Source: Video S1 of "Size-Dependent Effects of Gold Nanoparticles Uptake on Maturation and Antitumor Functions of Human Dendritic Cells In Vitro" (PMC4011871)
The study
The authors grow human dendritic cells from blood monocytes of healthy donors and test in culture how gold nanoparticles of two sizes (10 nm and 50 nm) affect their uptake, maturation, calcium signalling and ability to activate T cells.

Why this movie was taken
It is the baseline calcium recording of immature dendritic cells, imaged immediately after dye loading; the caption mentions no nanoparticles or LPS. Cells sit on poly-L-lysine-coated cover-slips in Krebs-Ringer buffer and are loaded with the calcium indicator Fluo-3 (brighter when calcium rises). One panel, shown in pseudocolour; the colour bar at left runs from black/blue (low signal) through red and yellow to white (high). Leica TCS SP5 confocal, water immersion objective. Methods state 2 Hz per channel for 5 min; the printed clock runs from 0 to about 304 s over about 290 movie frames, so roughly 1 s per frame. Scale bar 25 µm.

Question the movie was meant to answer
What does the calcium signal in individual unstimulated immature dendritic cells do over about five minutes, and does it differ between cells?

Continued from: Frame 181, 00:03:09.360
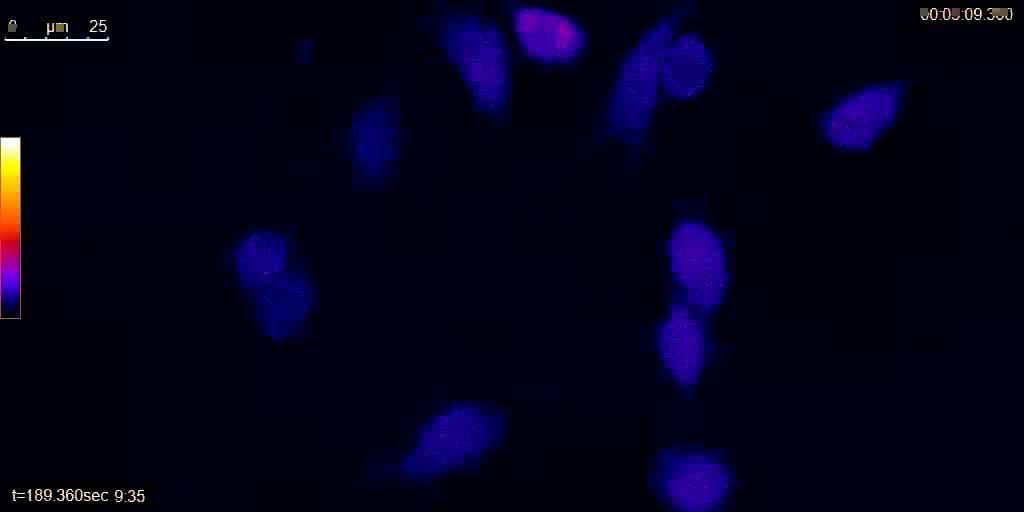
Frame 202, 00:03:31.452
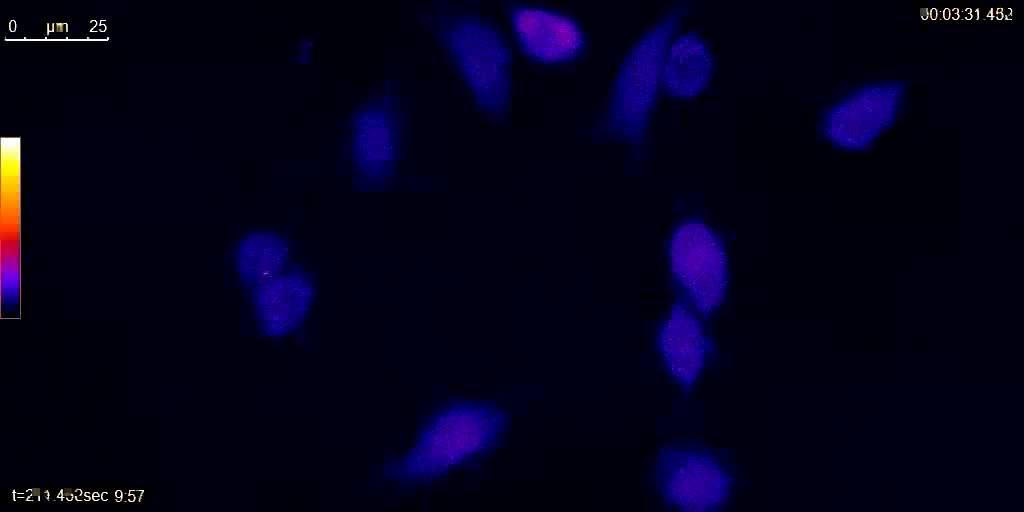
Several dendritic cells raise their calcium one after another. The elongated cell lying apart below the others brightens slowly from about 197-200 seconds and is still high in its centre at 211. The lower cell of the left-hand pair steps up from about 201 seconds and stays raised. The elongated cell above that pair starts around 207 and is bright by 210-211, adding to its series of events. The slow climb would fit gradual release or entry outpacing the pumps. The left pair's upper cell does not rise with its partner, so firing remains cell-autonomous; the close timing of the three rises may be chance.

The upper cell of the vertical pair stays raised more than 20 seconds into its fourth event, with a shallow dip around 200-203 before recovering. Its earlier events were largely cleared by this stage, so release or entry probably continues, or a second burst has overlapped the first. The elongated cell beside the brightest one finishes its transient.

A tiny bright spot marks the contact between the left pair. It was already there at time zero and reappears in many frames at the same place, so it is more likely dye trapped in a vesicle than a brief calcium puff.

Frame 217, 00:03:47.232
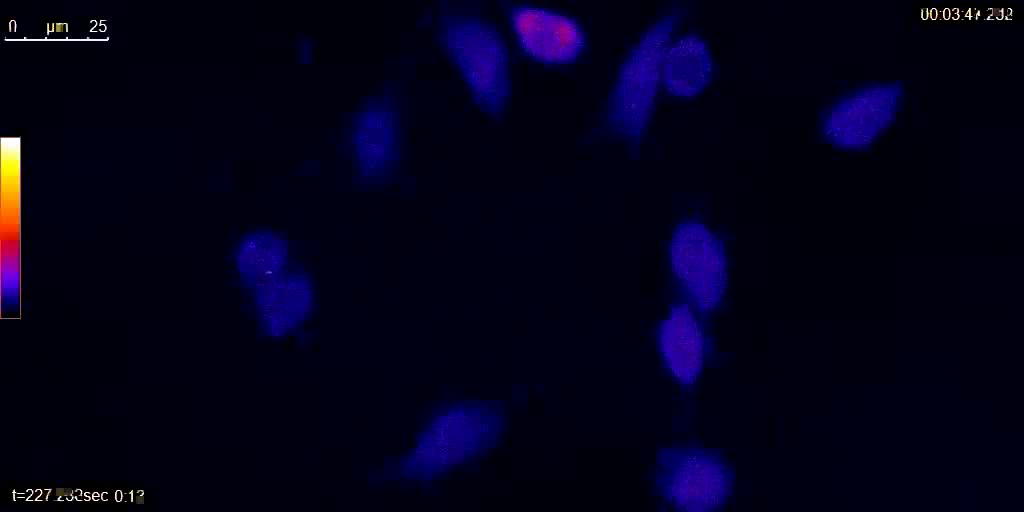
Several dendritic cells are now clearing calcium while the brightest one raises its own again. The elongated cell lying apart below the others loses most of its added Fluo-3 signal between about 212 and 222 seconds, then levels off, so its slow rise was a transient lasting roughly 20-25 seconds. The lower cell of the left-hand pair also fades back. The elongated cell above that pair peaks near 212 and declines only partly, with a small second rise near 225.

The upper cell of the vertical pair declines gradually and is clearly dimmer by 225-227. Its fourth event has lasted close to 40 seconds, about twice its earlier ones, so this cell varies how long it signals as well as when. Prolonged release, overlapping bursts or added entry could each explain this. Its partner is at most slightly brighter as it dims, too little to show calcium passing between them.

The brightest cell climbs from about 210-212 seconds, levels off by 222 and stays raised at 227, strongest on the same two sides. This is its third distinct rise, about 90 seconds after the second began.

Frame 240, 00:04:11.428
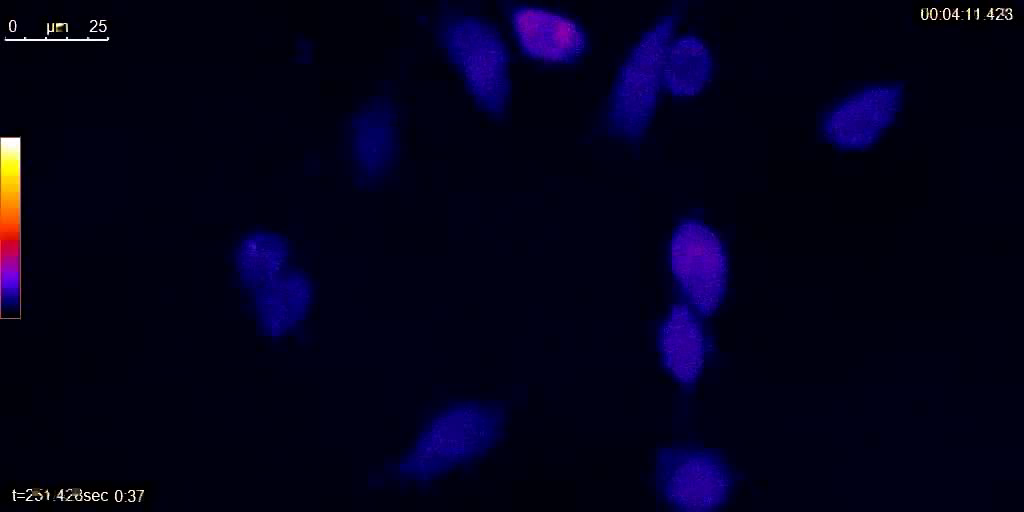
The upper dendritic cell of the vertical pair fires a fifth calcium transient. It finishes clearing its long fourth event and is low from about 231 seconds. It is still low at 242-243, then climbs steeply by 247 and stays raised across its body at 251. This rise begins nearly 60 seconds after the fourth, against roughly 59, 47 and 45 seconds between earlier starts, so the cycle is not steadily shortening. The quiet gap, however, lasted only about 12 seconds, compared with about 40 after the first event. Perhaps store refilling and IP3-receptor recovery were already under way during the slow fourth decline, though chance triggering remains possible. Its touching partner again does not follow.

The brightest cell begins to lose its third rise, dipping near 240, recovering slightly around 244-246 and clearly lower by 251, so removal is starting to outpace release or entry. The elongated cell above the left-hand pair fades from about 227 to 247 seconds, probably completing the clearance of its last event, and the remaining cells show no clear transient.

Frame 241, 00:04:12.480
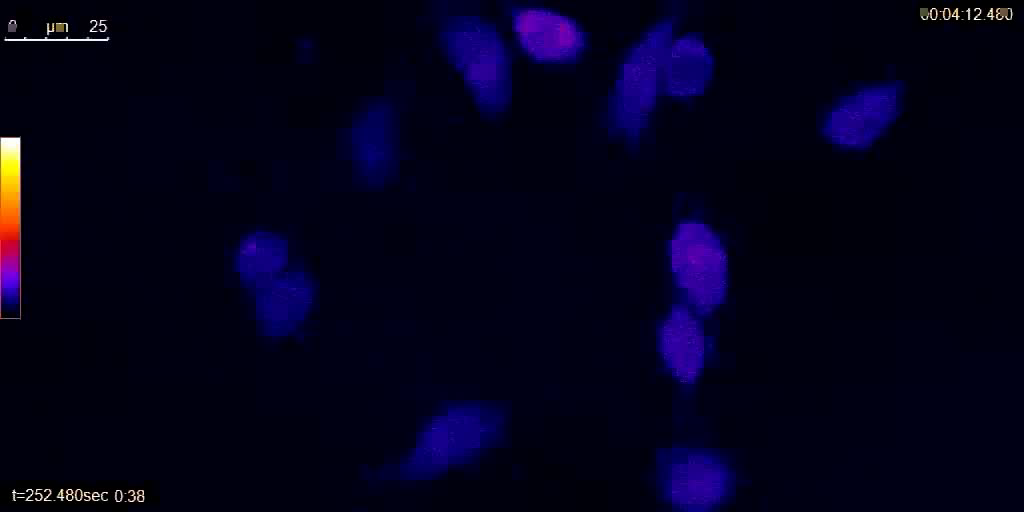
The dendritic cells hold their calcium close to where it was over this second, and no cell starts a new transient. The upper cell of the vertical pair keeps its fifth rise, with Fluo-3 signal still raised across the body and no clear step. Its first three events had begun to fall within about ten seconds of starting, so pump clearance may soon overtake release. Its touching partner stays steady.

The brightest cell is at most slightly dimmer, in keeping with the decline of its third rise over the previous few seconds. A small brighter patch in the upper cell of the left-hand pair is present in both frames while the rest of that cell stays low. Dye held in a vesicle or another organelle is a likely explanation, though local calcium is not excluded. Blocky texture in the dim cells is compression, not calcium moving within them.

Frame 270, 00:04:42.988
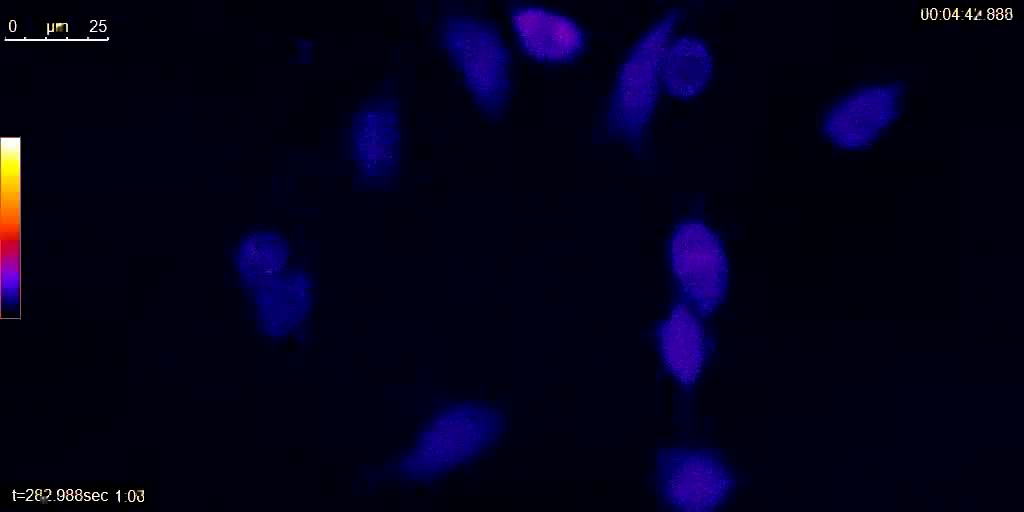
The upper dendritic cell of the vertical pair ends its fifth calcium transient and fires a sixth. Its Fluo-3 signal is still high at 257 seconds, has clearly fallen by 263 and is low at 267-274, so the fifth event lasted about 20 seconds, like its first three. It is bright across its body again by 278 and past its peak at 283. This rise starts only about 30 seconds after the fifth, the shortest interval so far. The store probably refilled quickly after this brief event, with chance IP3-receptor opening perhaps adding variability. Its touching partner brightens slightly and slowly, broadest around 265-283, without following either event.

The brightest cell completes its clearance, falling back close to its baseline by about 265 seconds, so its third rise was transient as well. The elongated cell beside the small round one brightens modestly, peaking near 274, a second and weaker event. The elongated cell above the left-hand pair brightens distinctly from about 280 to 283; if calcium, this is another firing, and bleaching cannot explain it.

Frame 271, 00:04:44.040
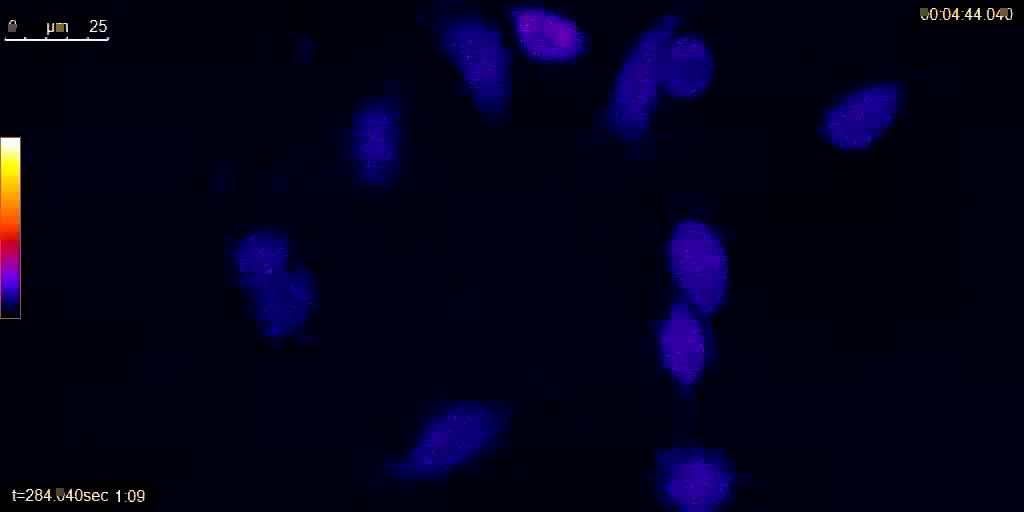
The elongated dendritic cell above the left-hand pair brightens further over this second, continuing the climb of the previous few seconds. Compression coarsens many cells in this frame and may add to the step, but the rise has now built over about four seconds, which favours a real calcium event like its earlier ones.

The upper cell of the vertical pair keeps most of its sixth calcium rise but looks slightly dimmer across its body, about six seconds after it brightened. It had already begun to fall, so pumps are probably overtaking release as in its brief earlier events. Its touching partner stays at a similar level without following. The elongated cell beside the small round one is no brighter, and perhaps a little dimmer, in keeping with the fading of its second event. The brightest cell sits near its baseline, with no new rise.

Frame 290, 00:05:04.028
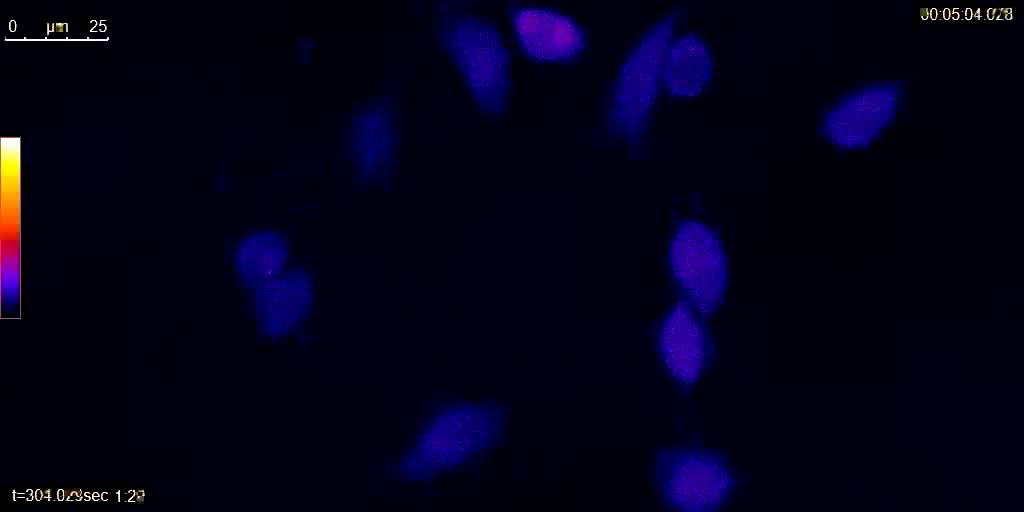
The upper dendritic cell of the vertical pair ends its sixth calcium transient and starts a seventh, weaker rise. Its Fluo-3 signal falls to a low around 290-295 seconds, climbs again by 297-298 and is still raised at 304. The rise begins only about 20 seconds after the sixth, the shortest spacing yet. Intervals were longer around the prolonged fourth event, so this is irregular firing rather than a steady acceleration, probably set by store refilling and chance IP3-receptor opening. Its touching partner drifts only slightly.

The elongated cell above the left-hand pair fades between about 286 and 301 seconds while the pair holds steady. This fits pump clearance, and its repeated rises and falls make it a second frequent firer. The brightest cell ends close to its baseline, its three earlier rises all cleared, yet still the brightest in the field. Heavier dye loading or elevated resting calcium remains possible.

Over five minutes, then, these unstimulated cells range from near-steady to repeatedly firing, each on its own timing and without visible spread between touching neighbours.

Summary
Immature dendritic cells keep cytosolic calcium low by pumping it into the ER and out of the cell. Brief releases, probably through IP3 receptors, can raise it until SERCA and plasma-membrane pumps clear it. Here all cells stay in the lower part of the Fluo-3 scale, with no stimulus mentioned, but most change at some point and several fire. The upper cell of the vertical pair produces seven rises, starting near 35, 94, 141, 186, 244, 276 and 296 seconds. Most last about 20 seconds, but the fourth lasts nearly 40. The elongated cell above the left pair is a second frequent firer, brightest near 50, 71, 95, 157, 212 and 285 seconds. The elongated cell beside the brightest one peaks near 15, 33, 136 and 185 seconds. The brightest cell rises three times, from about 56, 121 and 211 seconds, and returns close to its baseline by 265. The elongated cell beside the small round cell (peaks near 74 and, weakly, 274), the upper cell of the left pair (near 85), its partner (near 210) and the isolated lower cell (about 197-222) fire once or twice. The lone cell beyond the round one changes slowly, highest near 184.

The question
Unstimulated calcium behaviour clearly differs between cells: some stay near-steady, some show one or two modest transients, two fire repeatedly and irregularly, and the brightest makes three slow rises from a high baseline. The upper cell of the vertical pair is low at 93.5 seconds and raised at 156.7 and 304, while its touching partner changes little. The brightest cell is stronger at 227 than at 93.5 or 304. The movie answers the question clearly for these cells. Fluo-3 is not ratiometric, so unequal baselines may reflect loading, and compression and focus leave the smallest events uncertain. It gives no calcium concentrations or release mechanism.

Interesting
1. One cell fires seven times, with starts roughly 20-60 seconds apart, and another fires at least six. Variable store refilling and chance IP3-receptor opening could explain this. I am confident of repeated firing, less so of the cause. Calcium-free buffer, SERCA block and IP3-receptor inhibition, with many more cells, would test it.

2. Touching partners show no consistent matching rises, suggesting little calcium coupling or paracrine spread at rest. Confidence is moderate, since only two clear touching pairs were followed and small responses could be hidden. Uncaging IP3 in one cell while imaging its neighbour, plus dye transfer for gap junctions, would test this.

3. The brightest cell combines a high baseline with three slow rises, the first about 25-30 seconds long and the later ones a minute or more with decay. Its two bright sides persist between rises and the dimmer centre rises too, so uneven dye or a nucleus is more likely than local calcium. The slow clearance may reflect continued entry. The rises are fairly sure; elevated resting calcium is not. Ratiometric Fura-2 imaging, organelle dyes, Orai block and later staining for maturation markers such as CD83 could test this.

